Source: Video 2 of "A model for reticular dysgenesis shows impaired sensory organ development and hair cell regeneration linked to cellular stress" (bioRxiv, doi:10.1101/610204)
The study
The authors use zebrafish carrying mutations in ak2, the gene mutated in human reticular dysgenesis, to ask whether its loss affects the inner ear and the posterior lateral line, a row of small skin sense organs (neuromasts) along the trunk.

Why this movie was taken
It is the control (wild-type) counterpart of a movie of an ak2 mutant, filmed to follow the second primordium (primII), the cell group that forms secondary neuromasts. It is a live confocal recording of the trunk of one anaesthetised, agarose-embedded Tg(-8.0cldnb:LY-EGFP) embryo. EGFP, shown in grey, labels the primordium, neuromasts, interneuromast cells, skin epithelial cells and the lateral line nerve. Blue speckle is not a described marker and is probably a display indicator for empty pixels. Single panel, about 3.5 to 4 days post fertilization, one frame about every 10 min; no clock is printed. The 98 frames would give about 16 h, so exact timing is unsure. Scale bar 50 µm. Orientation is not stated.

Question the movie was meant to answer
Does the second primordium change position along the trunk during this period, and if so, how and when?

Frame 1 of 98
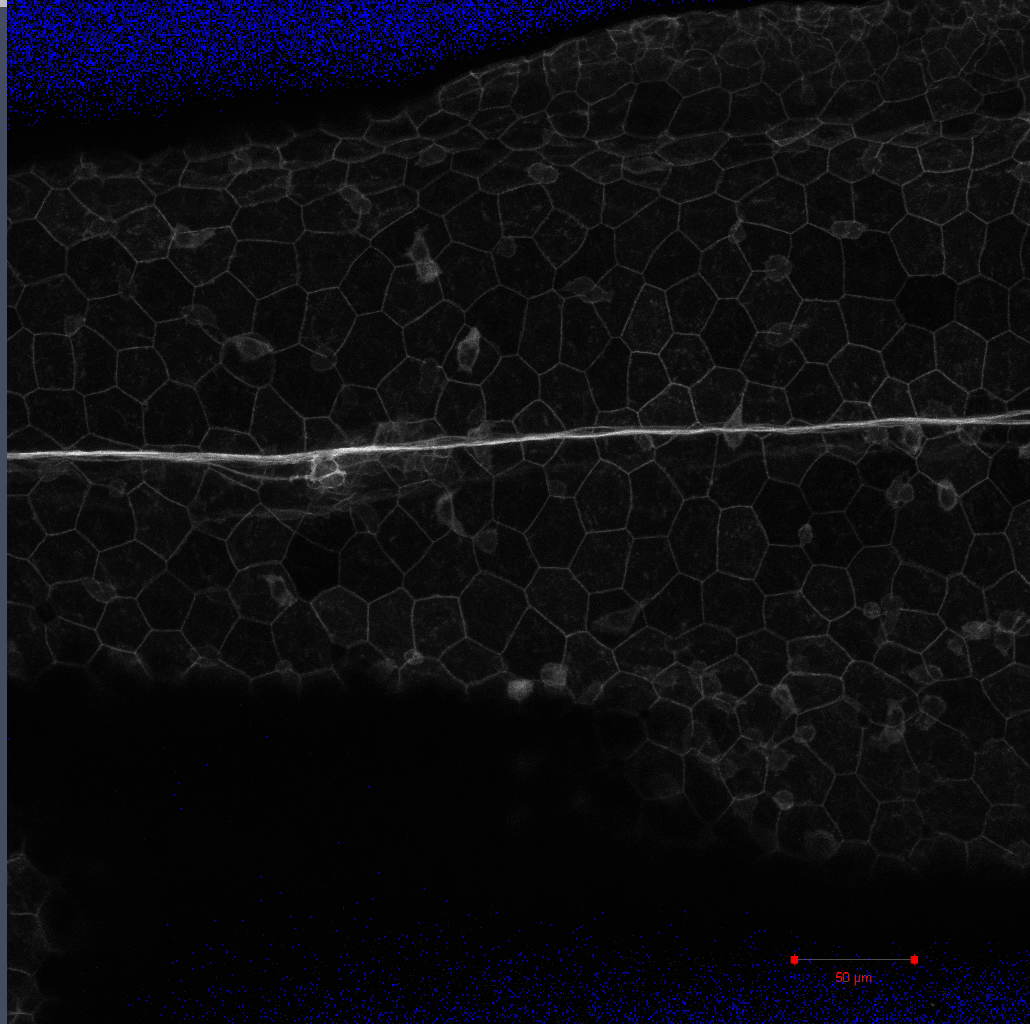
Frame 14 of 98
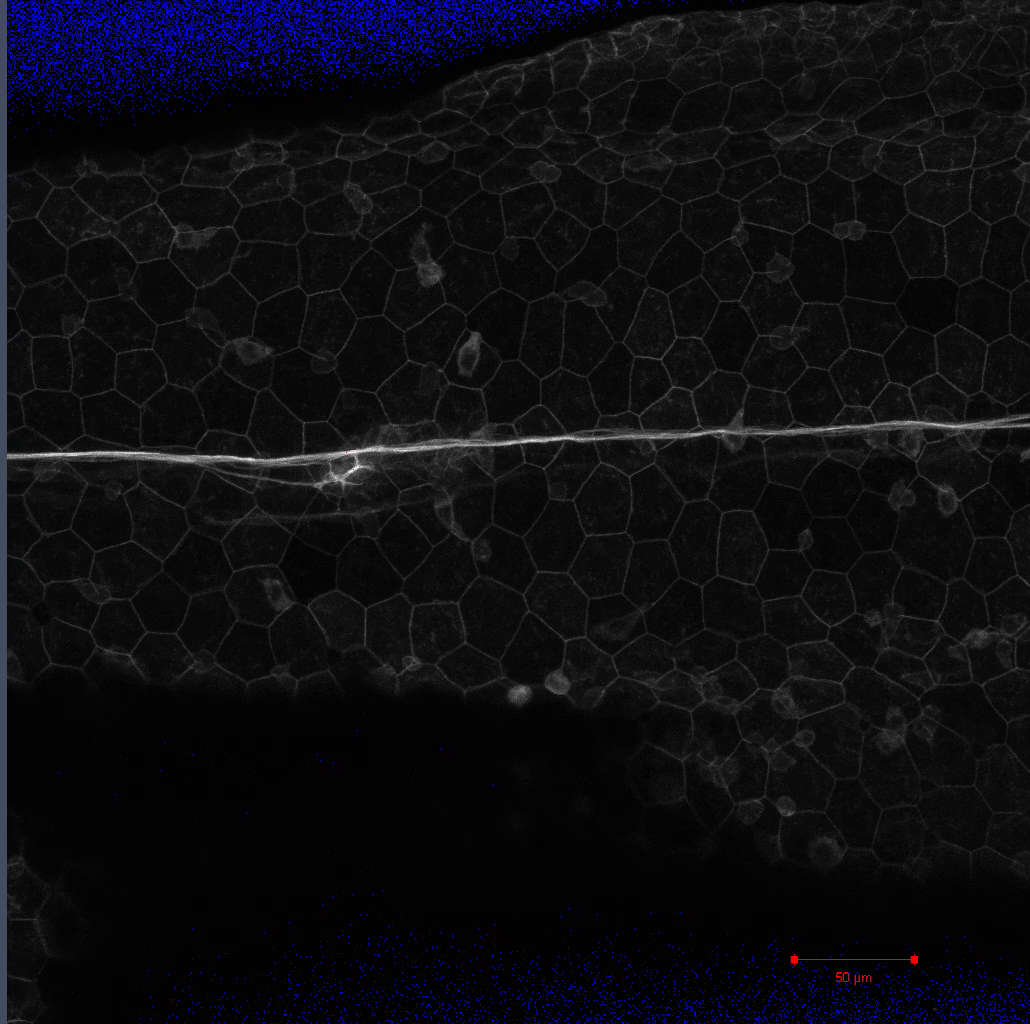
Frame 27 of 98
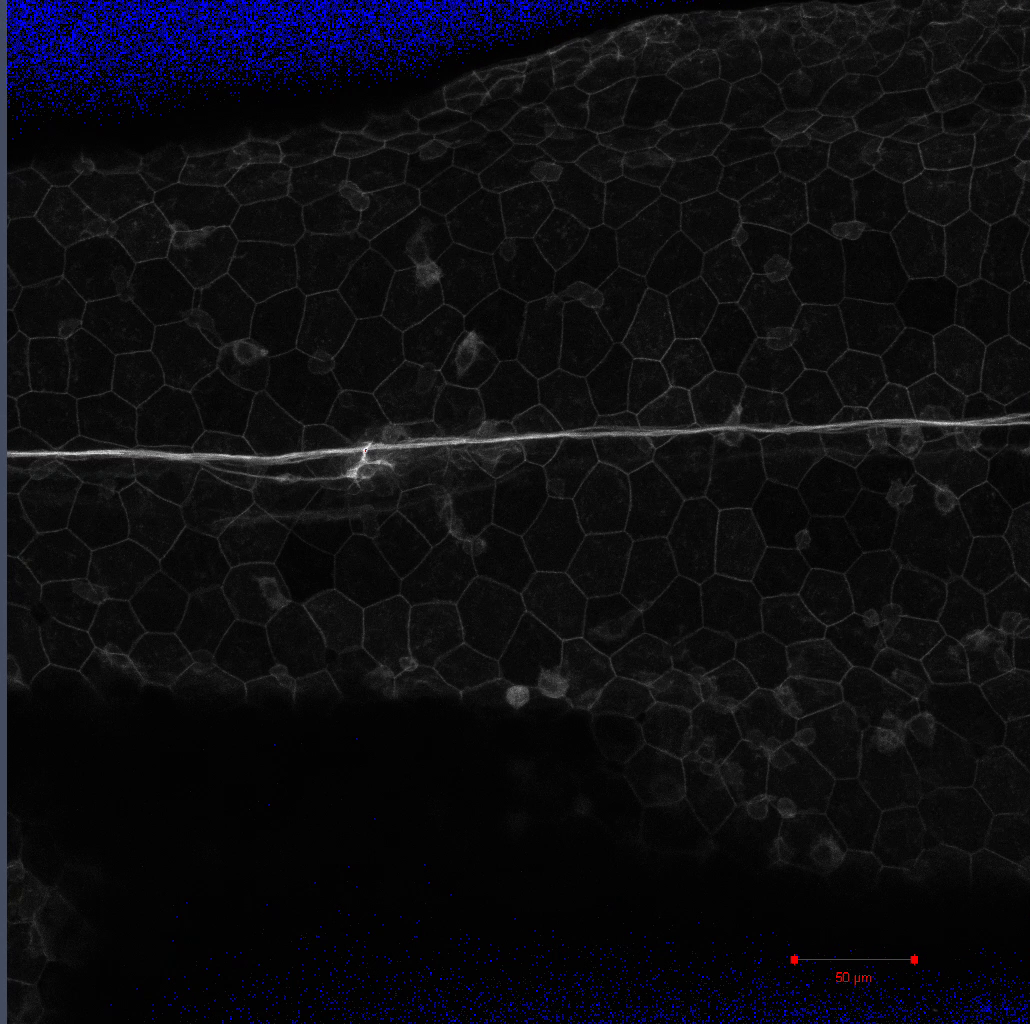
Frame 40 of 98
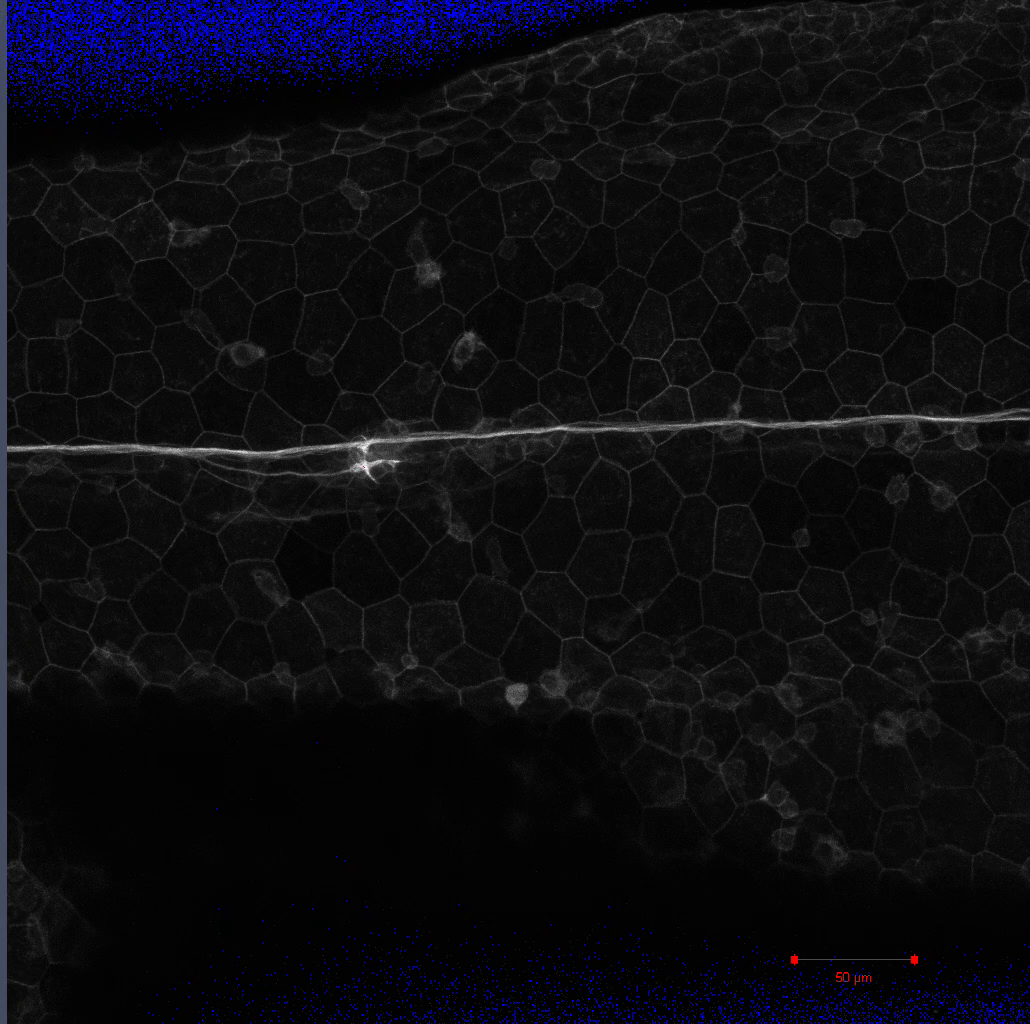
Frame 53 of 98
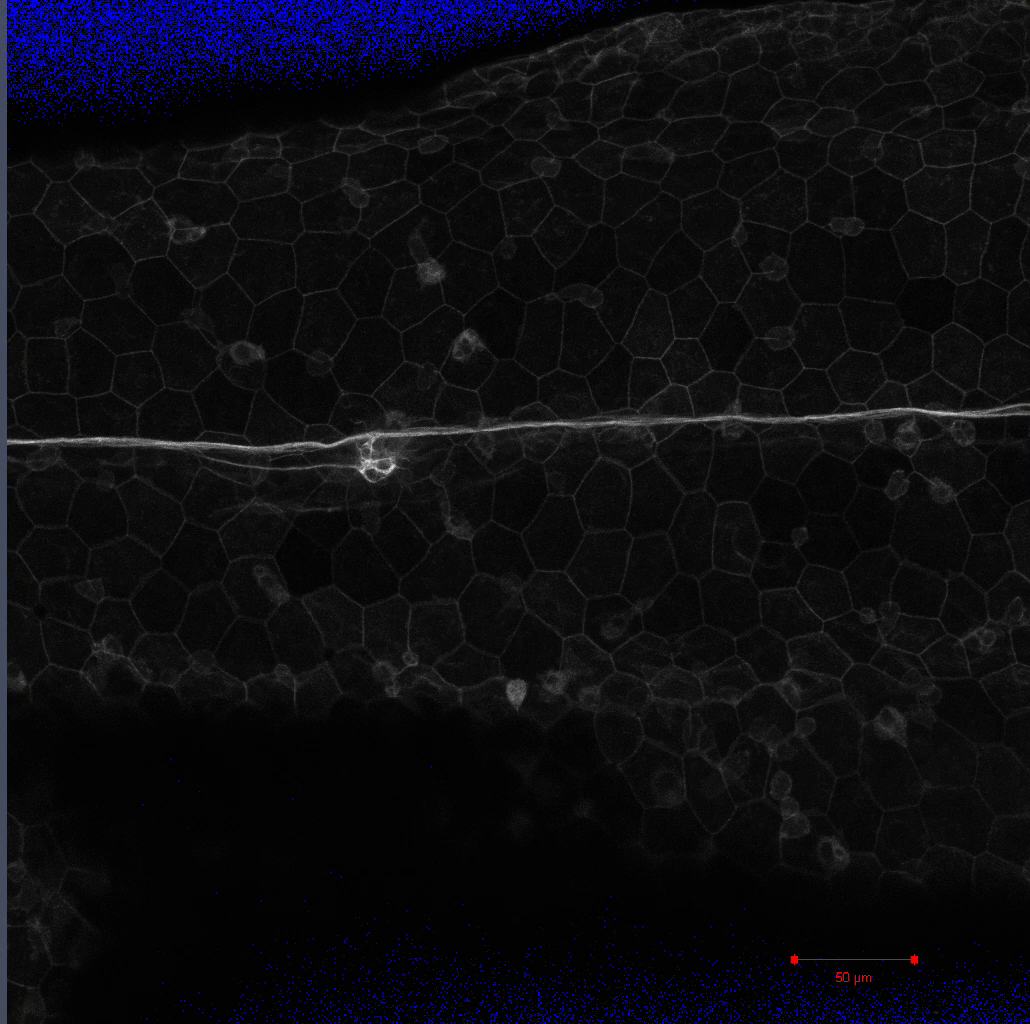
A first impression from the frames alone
Sensory ending travels with primII, then drops off as primII goes on. Seen: the arbor moves tailward about 17 µm in the first 4.5 nominal hours, then nearly stops while primII continues. The place where its parent axon leaves the bundle stays roughly fixed, so the side branch lengthens alongside the nerve rather than taking the shortest path. Established: pioneer axons extend with the first primordium. Inference: trailing primII cells may tow or guide a late axon until they are deposited, so innervation would be set up during migration instead of found afterwards. The cells around the arbor are too dim to prove contact.

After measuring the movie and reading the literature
Nerve ending rides with a settling sense organ
In one normal zebrafish larva, a sensory nerve ending already wrapped around cells of a newly formed skin sense organ shifted about 14 µm tailward together with that organ and then nearly stopped, while the migrating cell group ahead moved faster and left it behind.

First the limits. Whether primII or the organ pulls the axon cannot be tested here: that needs ablation and separate labels. The only other movie went against tailward pulling. Everything below on tailward motion is one control embryo.

The bright ending below the lateral line nerve does move. Its centroid shifts 14.2 µm tailward over 27 frames, then nearly stops, against skin drift of about 1-3 px.

The reader thought the surrounding cells too dim. They can be seen: from frame 1 the ending encircles cell outlines. My first estimate of organ position included the arbor, so I repeated it with arbor pixels masked out. One of 12 settings failed. In all 11 others both organ edges moved tailward, medians 12.8 and 13.8 µm, though single settings ranged from 2 to 17 µm. The simplest reading is that the ending moves because its organ moves.

The organ is probably LII.1, which the authors circle just behind primII. Their fixed images show a hair-cell reporter on in LII.1 at 3.5 dpf and LII.1 overlapping primII's trailing end at 4 dpf in a wild-type fish. I could not match their wild-type Fig. 4B to this movie, and no marker here proves identity.

Organ and primII start joined by a streak of labelled cells at similar speeds, about 4.6 and 5.4 µm/h. The arbor then slows to about 3 µm/h while primII reaches 8-12. It is a gradual parting, not a drop-off; the coarser same-method comparison alone would not separate the early speeds.

In the mutant, arbor and organ both go headward about 10-13 µm while primII lies tailward. So arbor and organ shift together in 2 of 2 movies, but tailward in 1 of 2. Genotype and stage differ, so this limits the claim rather than refuting it.

The side branch lengthens from about 42 to 71 µm, partly because its departure point moves headward, against the reader's fixed point. Long branches running tailward to secondary organs are visible in the paper's 5 dpf images, so their existence is ordinary.

Towing of axons by a primordium, and later axons trailing to more rostral organs, is established; the nearest paper opened is PMC12848573. Source and published version analyse neither in passages read. What is left is modest: a measured joint shift of an attached ending and its settling secondary organ. If ending and organ still advance after primII is ablated, towing by primII is wrong.

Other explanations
1) Late growth cone towed or guided by trailing primII cells until dropped (first reader). For: similar speed for ~10 frames; labelled cells continuous from arbor to primII in frames 2-26. Against: ending already rings cells at frame 1, then lags primII; the mutant arbor goes the other way. About 25% as stated; merges with the best reading if LII.1 is still being deposited.
2) Arbor remodelling in a static organ. For: tailward processes in frames 20-44; two caudal-edge settings of only 2.1 and 3.7 µm. Against: both organ edges go tailward in 11 of 11 valid settings. About 12%.
3) Stage drift or skin growth. Against: drift ~1-3 px versus 36 px. Under 3%.
4) Primary neuromast unrelated to primII. Against: adjoins primII; Figs 4B and 6B name the organ in this place LII.1. This embryo has no marker proving it. About 8%.
5) Hair-cell division or several axons changing ring shape: may explain shape, not the shared shift; untested.

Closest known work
Nearest opened: PMC12848573 (passages). It states that axons are initially towed by a primordium, that later-differentiating neurons trail behind it and innervate more rostral neuromasts (citing Pujol-Martí 2010; Sato and Takeda 2013), that GDNF is needed for towed axons, and that axons to secondary neuromasts travel within the collagen mesh to organs lying further ventral. Same kind of process; differs: regeneration study, no primII time-lapse. PMC8255702 (opened): afferent growth cones closely follow primI, efferents lag 8-14 h; differs in primI and much greater speed. PMC11318972 (opened): axon-primordium association, newly formed neurons reach neuromasts later, Sema7A shapes arbors; no moving LII.1. PMC12190404 (opened): deposition of stable neuromasts; no axons. PMC12824826 (opened): anterior line. Metcalfe 1985, Gilmour 2004, Pujol-Martí 2010, Nuñez 2009: citations only, not opened, and could contain this. Left as new: a measured joint shift of an attached ending and its secondary organ, in one embryo.

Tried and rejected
Skin drift from four patches: too small. First velocity scan locked on static skin borders; discarded, redone with median removal and off-target windows. Slant-stack on arbor: coarse before frame 28, unstable after. Lower-band organ edges noisy. Organ edges without arbor pixels: 1 of 12 settings invalid, others variable but all tailward. Mutant nerve trace slipped (banding), so centroid and fixed-window edges were used.

